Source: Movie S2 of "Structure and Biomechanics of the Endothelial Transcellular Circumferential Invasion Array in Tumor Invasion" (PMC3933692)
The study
The authors add human breast cancer cells to a confluent monolayer of human umbilical vein endothelial cells (HUVEC) in culture and film the endothelial actin-myosin cytoskeleton during invasion. Cancer cells can pass between endothelial cells (paracellular) or through a single one (transcellular).

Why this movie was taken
It is the transcellular example, paired with a separate paracellular movie. The route was judged by differential interference contrast, not shown here; cell borders are not labelled. HUVEC express GFP-RLC, the tagged regulatory light chain of myosin II, from an adenovirus (green); it marks myosin, including that on stress fibres. MDA-MB231 cancer cells are red (the methods give PKH26 dye for time-lapse work). Left panel: both colours merged. Right panel: the same field, GFP-RLC alone with intensity inverted, so darker means more myosin. Live spinning disk confocal, 100x objective, one image every 4 min, 30 frames. No clock or scale bar is visible in the first and last frames; time since the cells were added is not stated.

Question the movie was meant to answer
Does the endothelial myosin network change around an invading cancer cell, and if so how, where and when?

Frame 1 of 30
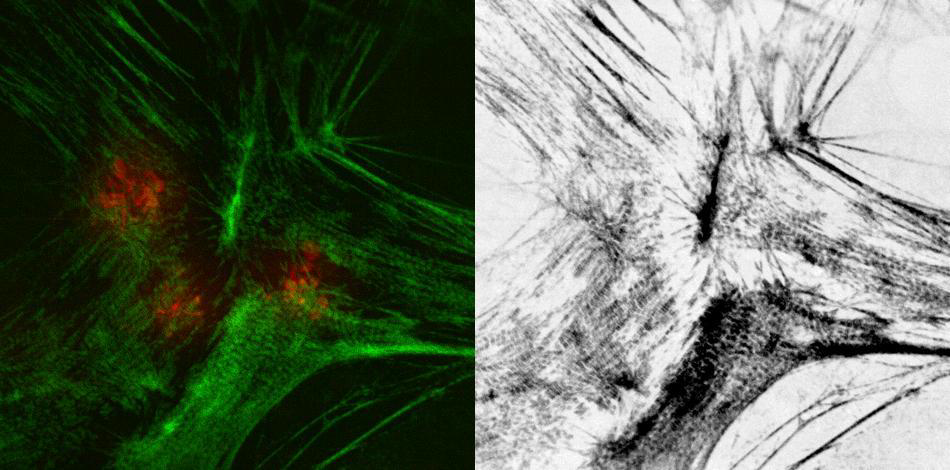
The system is a sheet of endothelial cells held under tension by actin and myosin II, with breast cancer cells trying to get through it. Myosin filaments pull on antiparallel actin in stress fibres, which are anchored at adhesions to the substrate and, in many endothelia, coupled to junctions. Phosphorylation of the regulatory light chain (RLC) switches this motor on, but GFP-RLC reports where myosin is, not how active it is. A cell passing transcellularly must open a path through one endothelial cell's body, so the film asks whether the myosin there is cleared, recruited or rebuilt.

At the start, the endothelium is already contractile and unevenly organised. Myosin lies in periodic spots along long stress fibres, as expected of repeating contractile units, and is dense in one broad cell whose concave edge carries a thick bundle, probably bearing tension. A short, thick myosin bundle ends near the cancer cell signal. That signal forms three clusters, which could be separate cells or parts of one, since membrane dye often gathers in vesicles. Beside the right-hand cluster, myosin is sparse between denser networks, crossed by fine fibres. This gap may be early remodelling or simply existing architecture; no myosin ring is evident, and one frame cannot establish invasion.

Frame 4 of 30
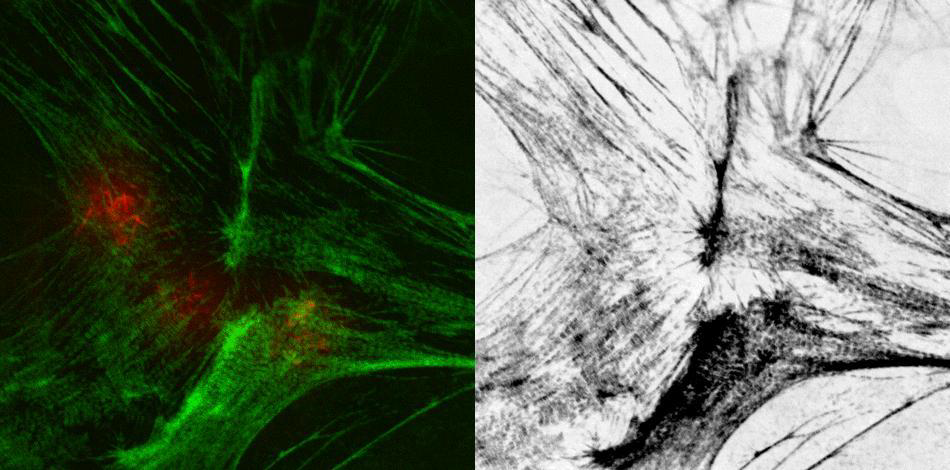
Over these 12 minutes the endothelium rearranges its myosin around the cancer cell signal, without opening a clearly larger gap. The short bundle above the gap becomes a longer cable, thinner along its upper part, while its lower end gathers into a knot with short fibres radiating from it. Such a focus suggests local contraction pulling on attached actin. Beside it, the speckled network thins away from the gap and remains dense in a band nearer the gap's upper border. In the broad cell below, myosin concentrates along one flank, probably by bundling or recruitment.

The gap keeps nearly the same width and its bridging fibres. Faint cancer cell dye lies within it throughout, so the cancer cell body may already occupy this myosin-poor zone. The dye clusters change shape between frames, and the right-hand one comes to overlap the dense endothelial myosin more, consistent with an active cell or moving vesicles. Still no closed ring is visible, and endothelial motility unrelated to invasion could explain the rearrangement.

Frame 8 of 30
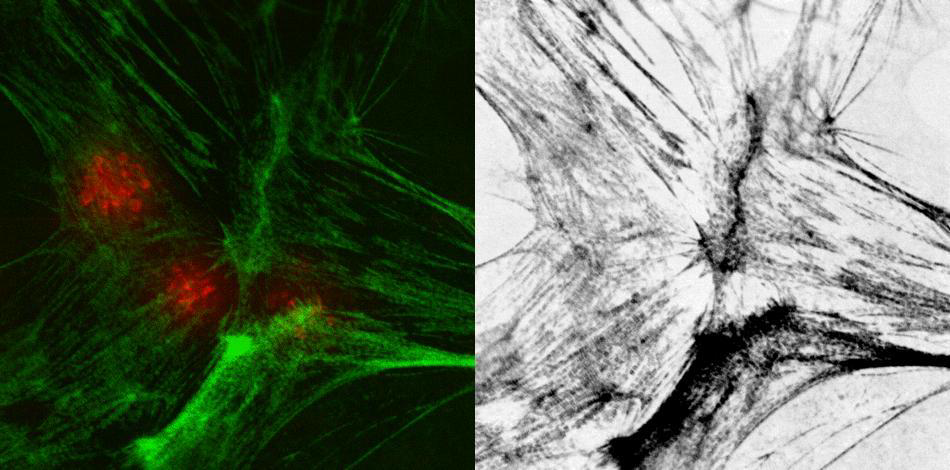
The endothelium is concentrating myosin at the border facing the cancer cell while its network above the gap comes apart into separate bundles. Over these 16 minutes the broad cell builds a dense myosin rim along its gap-facing edge, clearest from frame 6 onward, while parts of its interior thin. This suggests local recruitment or inward flow, perhaps bracing the edge against the cancer cell, although retraction of that edge could look similar. Above the gap, the speckled mesh gives way to aligned, separated fibre segments, and the dense band recedes along them.

The knot noted earlier loosens into a triangular mesh, then partly condenses again, so it is not a steadily tightening focus. Strands beneath it still bridge to the broad cell, with cancer cell dye on both sides. The left and middle dye clusters brighten, perhaps because more of the cancer cell has entered the focal plane, though a focus shift could contribute. The myosin rim is one-sided, not a closed ring.

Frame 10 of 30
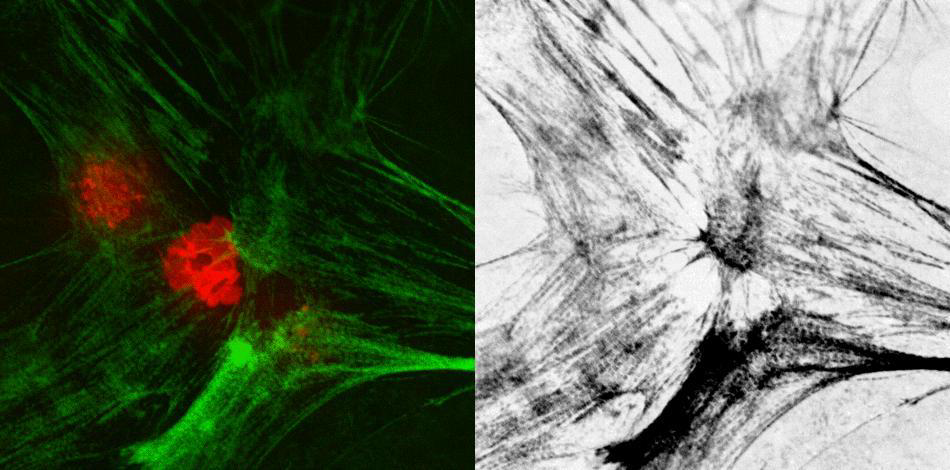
The cancer cell now pushes a broad, lobed front into the plane of the endothelial stress fibres, the strongest sign of invasion so far. The middle dye cluster first gains a bright, ragged edge in frame 9, then by frame 10 is a sharply bounded, scalloped sheet two to three times larger in area. Membrane protrusions or blebs spreading at this level would look like this. Endothelial fibres stay sharp and the left cluster changes little, so a focus shift alone is unlikely, but one plane cannot show whether the cell has reached the substrate.

The front occupies territory already poor in myosin and abuts the spiky focus, whose fine strands still cross it. Within that territory, beside the strands, GFP-RLC falls to its lowest level in a pale oval by frame 10, so the endothelium is probably beginning to open there. Above the focus, the myosin cable fades from its upper end and leaves a rounded mesh, suggesting disassembly or loss of tension. The pocket to the right changes little and thin strands still span it. The broad cell's rim there thins and breaks up, so its earlier build-up was not a lasting brace. No closed ring surrounds the front.

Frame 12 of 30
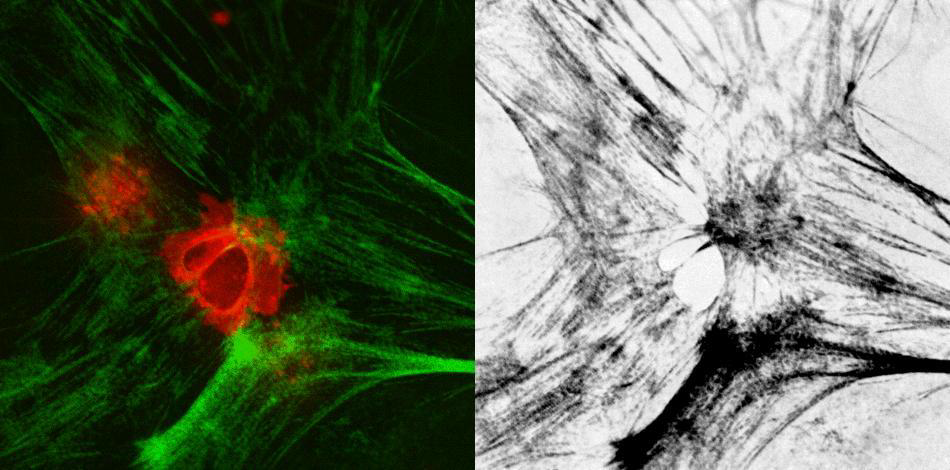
The cancer cell now appears to pass through two neighbouring openings in the endothelium and to spread beyond them. Two smooth ovals lose all GFP-RLC, even the diffuse signal, so endothelial cytoplasm is probably displaced there. The larger was already emerging at frame 10; both are sharply bounded by frame 11, and the smaller then lengthens, growing by about half in 4 minutes. Each matches a dye-poor oval rimmed by bright dye, as expected of a cancer cell body cut in cross-section with its membrane at the opening.

Outside the openings, the lobed sheet roughly doubles in area, extends into the right-hand pocket and overlaps myosin strands that stay intact. This suggests it slides beneath them, though one plane cannot exclude above.

The openings' smooth, rounded edges suggest tension or outward pressure, but myosin lines them only faintly. It is concentrated on one side, in the focus and the strand separating the two openings. That strand may be a stress-fibre bundle resisting passage. The focus meanwhile spreads into a wider mesh, so it is being remodelled rather than simply contracting.

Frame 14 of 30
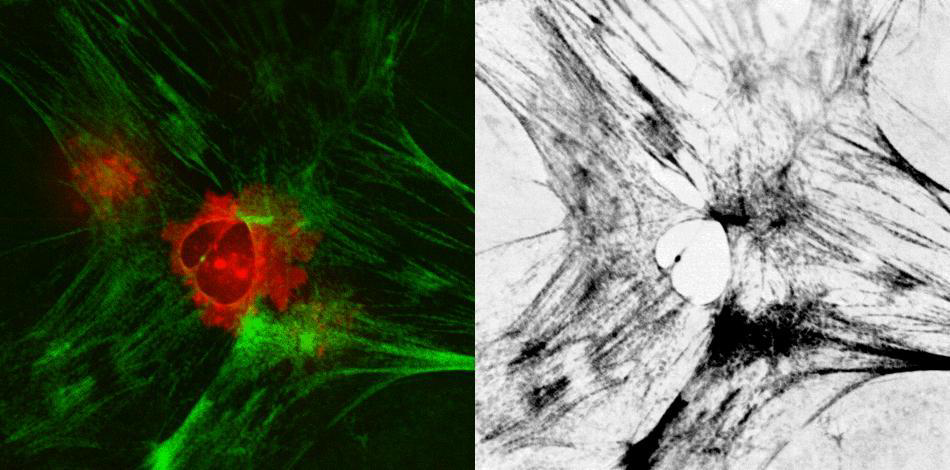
The endothelium loses most of the strand dividing the two openings, and the cancer cell comes to fill nearly one rounded opening, about half again as large as the two were at frame 12. At frame 13 the strand's dense segment still lies next to the myosin focus and a fine line continues to the far margin. By frame 14 that segment is gone, and a compact myosin bead with a short thread lies near the opposite margin. Myosin displaced to the far end in 4 minutes suggests that the strand gave way or was drawn thin near the focus and its myosin recoiled along it, though local disassembly is possible. A line of cancer cell dye still marks the divide, so the merger may be incomplete.

At the opening's upper margin, part of the mesh condenses into a short, thick myosin bar, reversing the focus's earlier spreading. This is probably local contraction or recruitment at the strand's former anchor. Elsewhere the margin carries only fine, uneven myosin lines, so there is still no strong ring.

The lobed front advances farther beneath or above the fibres on the right. The broad cell's myosin concentrates again at its gap-facing end while its flank bundle thins abruptly by frame 14, suggesting redistribution of tension.

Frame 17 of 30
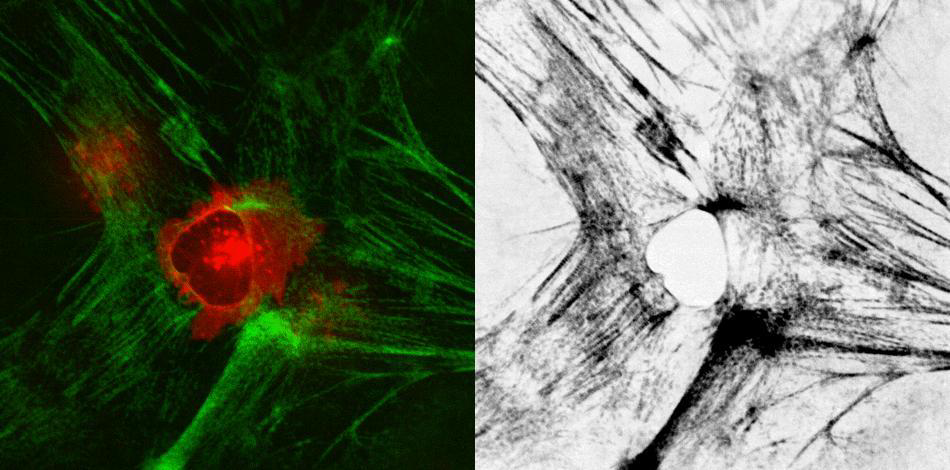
The endothelium gives up its last tether across the passage, and the cancer cell now occupies one heart-shaped opening. The myosin bead persists through frame 16, and in frames 15 and 16 a fine thread can again be followed from near the upper margin toward it. Both vanish by frame 17 with the line of dye, completing the merger within about 4 minutes. This weakens the earlier idea of a complete snap and recoil: a thinned tether, partly out of this plane at frame 14, probably held until this final break or detachment. A notch in the margin near its former attachment suggests that the endothelium there has not yet relaxed.

The opening enlarges by about a third, and bright dye-labelled vesicles gather inside it, probably as more of the cell body enters this plane. Beyond it, the front's lobes fill out into a slightly broader sheet.

Endothelial myosin remains concentrated in the bar at the upper margin and a dense mass below, with only a thin line between them. The mesh beside the bar loosens into fibres, while the broad cell's flank bundle refills, showing that its loss was temporary. There is still no strong closed ring.

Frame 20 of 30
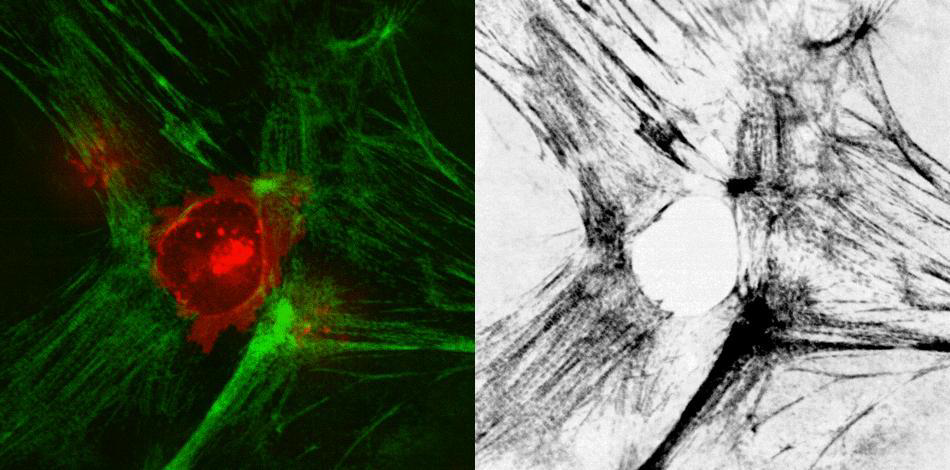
The endothelium yields further, and the cancer cell now fills one larger, rounded opening. The notch fades by frame 19 as the margin there relaxes, and the opening widens on all sides, its area growing by about three quarters in 12 minutes, the fastest sustained widening since the tether was lost. A smooth outline as it grows fits outward pressure from the cancer cell body together with tension in the surrounding endothelium; this film cannot separate them. The cancer cell's lobed front shrinks back on the right while lobes persist below, so its earlier spreading there was not sustained. Perhaps membrane is being drawn into the body, or that protrusion has simply retracted.

Endothelial myosin strengthens on one side. The upper bar compacts into a dense knot, and the fibres above it become straighter and denser, as if bearing load. Below it, several fine strands now run past the opening to the dense mass, where one thin line dominated before. This is probably local stress-fibre assembly or bundling. The opposite margin has only a short, thin arc, so myosin forms a bracket rather than a ring.

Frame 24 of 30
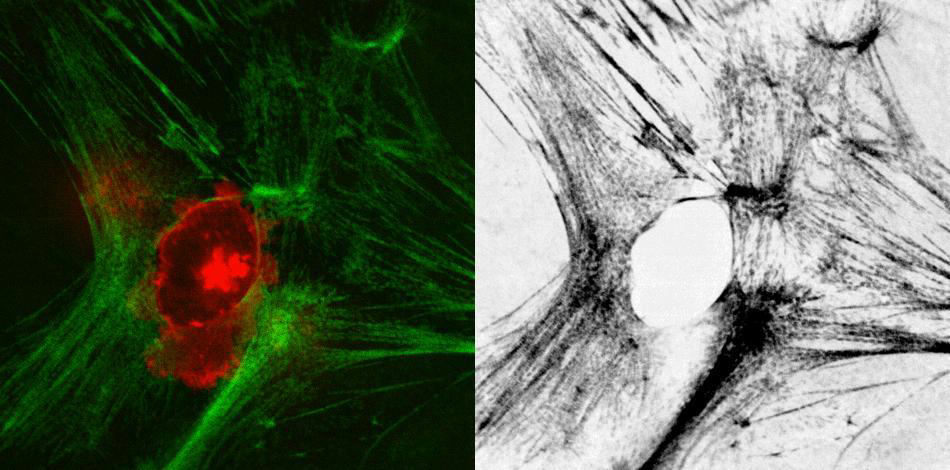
The endothelium extends its myosin bracket around the cancer cell as the opening stops widening and lengthens into an oval, with little net change in area. The faint arc on the far margin thickens, and by frame 22 a thin line links it to the dense upper knot, so myosin now borders the top and one flank almost continuously. The lower and outer margins stay poor, leaving a partial ring. Such an edge cable could brace the opening or start to narrow it, but no steady closure follows.

The knot spreads into a longer bar, with short wavy strands beneath it. The dense fibres above shorten toward the bar through frame 22, probably by contraction or disassembly, before a looser mesh replaces them.

The cancer cell withdraws its remaining flank lobes and spreads a broad lobe downward through myosin-poor territory beside the thick bundle. The opening elongates the same way, suggesting a shift in the cell's direction of spreading. Farther out, the strip of endothelium beside the passage widens by about a fifth. Its outer border rounds from a corner into a smooth curve and shifts toward a dim area that keeps some diffuse GFP-RLC and fine fibres, probably a weakly labelled neighbour rather than bare space. Fibres aligned along that border may carry tension, but the strip is spreading, not retracting.

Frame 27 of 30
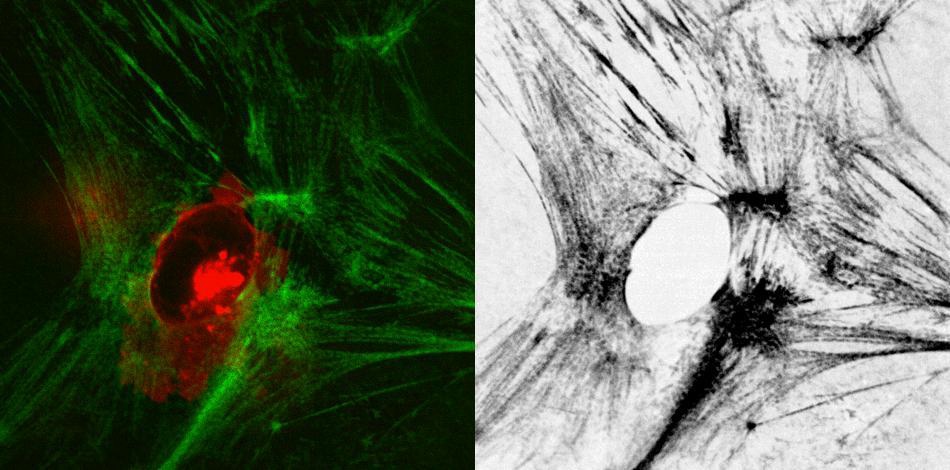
The endothelium now holds the passage at nearly constant size, about 5% smaller at most, while shifting myosin along its margin. The arc on the outer flank extends downward, and by frame 27 a thin myosin line borders that flank below a small notch, probably where the edge is locally restrained. Meanwhile the line joining the arc to the upper bar fades, so the bracket is being redistributed rather than closing into a ring. The lower margin stays myosin-poor.

On the opposite flank, the strands between the bar and the dense mass become straighter and better separated, and the mass spreads toward them, consistent with load-bearing bundles forming there.

The cancer cell fans its lower lobe outward, overlapping endothelial myosin that remains in place, and sends lobes back beside the strands, so its earlier flank withdrawal was temporary. The endothelium's outer border keeps moving toward its dim neighbour, widening the strip further, while coarse fibres below it fade. Tension there may be easing, though active spreading could do the same.

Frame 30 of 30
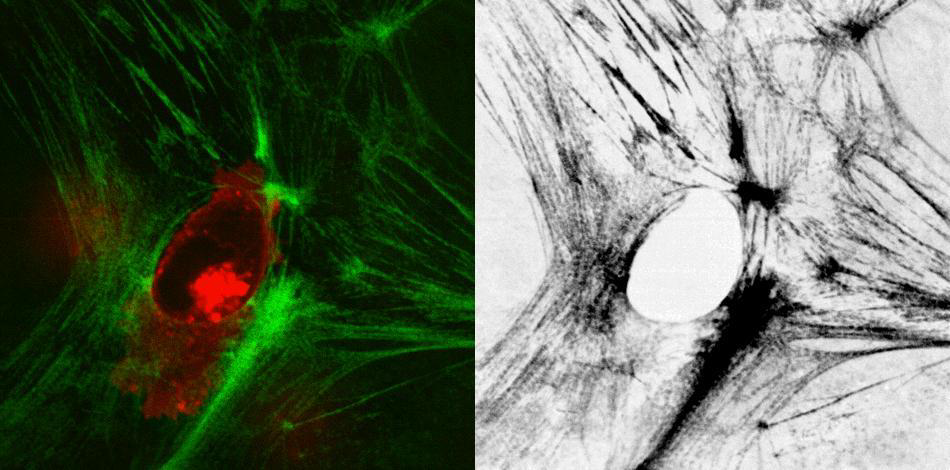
The endothelium yields again: the passage widens by roughly a seventh over frames 28 and 29, then holds, as its upper margin gives way up to a fine overlying strand and the flank facing the strands moves outward. The cancer cell body still fills it.

Endothelial myosin condenses along that flank. The upper bar shortens into a compact knot, the bundle above it darkens and joins it, and the mass below merges with the thick bundle into one heavier cable. The strands between them crowd toward the margin. Together they resemble a load-bearing line deflected around the cancer cell, probably through contraction and recruitment, though the film does not measure force. On the opposite flank the arc's lower part stays dense, while its upper part thins and splits into two fine lines. The lower margin remains myosin-poor.

The cancer cell extends its lower lobe farther and withdraws most lobes beside the strands. The film therefore ends with an open passage and a local, changing myosin bracket, with neither a strong closed ring nor resealing seen.

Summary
The endothelium is a contractile sheet whose myosin-bearing stress fibres must yield locally for a cancer cell to pass. Times run from the first frame. During the first half hour, endothelial myosin reorganises near the cancer cell dye, forming a cable, a spiky focus and changing edge bundles, but no clear passage. At about 36 min the cancer cell pushes a lobed front into the stress-fibre plane beside the focus. By 40 min two smooth openings exclude GFP-RLC, and the cancer cell body fills them. The myosin strand between them thins by 52 min and its remnant disappears by 64 min, leaving one passage. This grows by about three quarters to 76 min, lengthens, holds nearly steady, then widens by about a seventh between 104 and 112 min. Meanwhile endothelial myosin condenses into a knot at the upper margin, a heavy bundle below and strands between. The cancer cell extends and withdraws lobes, finally favouring the lower side. At 116 min the passage remains open.

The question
Partly answered. Endothelial myosin does change around the invading cell, locally and unevenly. It is lost from the passage itself (frames 10 to 11), then the dividing strand goes (frames 14 to 17). A bar condenses at the upper margin from frame 14 and strengthens by frame 20, while fine strands gather along one flank. A thinner, shifting arc forms opposite (clear from frame 20), but the lower margin stays myosin-poor, so no strong closed ring appears. Around leukocytes, endothelial pores carry F-actin rings, yet their phosphorylated myosin light chain is also asymmetric (PMC4737874). In the paper's paracellular movie the opening is likewise bordered mainly on one side, so this pattern need not mark the transcellular route; that opening later narrows and disappears, so this film may simply end before resealing. The film cannot show whether contraction opens the passage, resists it or responds to it, because GFP-RLC reports location rather than activity. Remodelling before frame 10 may be ordinary motility, and unlabelled borders leave the transcellular route to the authors' DIC.

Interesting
First, the passage begins as two openings divided by a myosin strand, and its fastest sustained widening follows the strand's loss. One cancer cell may push two protrusions around a stress-fibre bundle that acts as a barrier until it fails. I am confident of the merger and its timing, less so of the mechanism. In the paper's ablation movies, fibres cut beside a cancer cell part within about 5 s, so such fibres can bear tension. Cutting the strand early, with an actin and membrane label, would test whether it limits widening.

Second, the cancer cell's lobes overlap endothelial myosin that stays intact, suggesting that it spreads beneath the endothelium while its body is still in the passage. Confidence is moderate because there is only one plane. Z-stacks with an endothelial membrane marker and substrate-contact imaging would settle it.

Third, the passage opens beside a pre-existing myosin bundle that becomes the focus, while the left dye cluster fades without opening a passage. If that cluster is a second cancer cell, local endothelial architecture may favour entry. This is speculative from one film. Mapping many entry sites against prior myosin, then locally activating or inhibiting contractility, would test it.

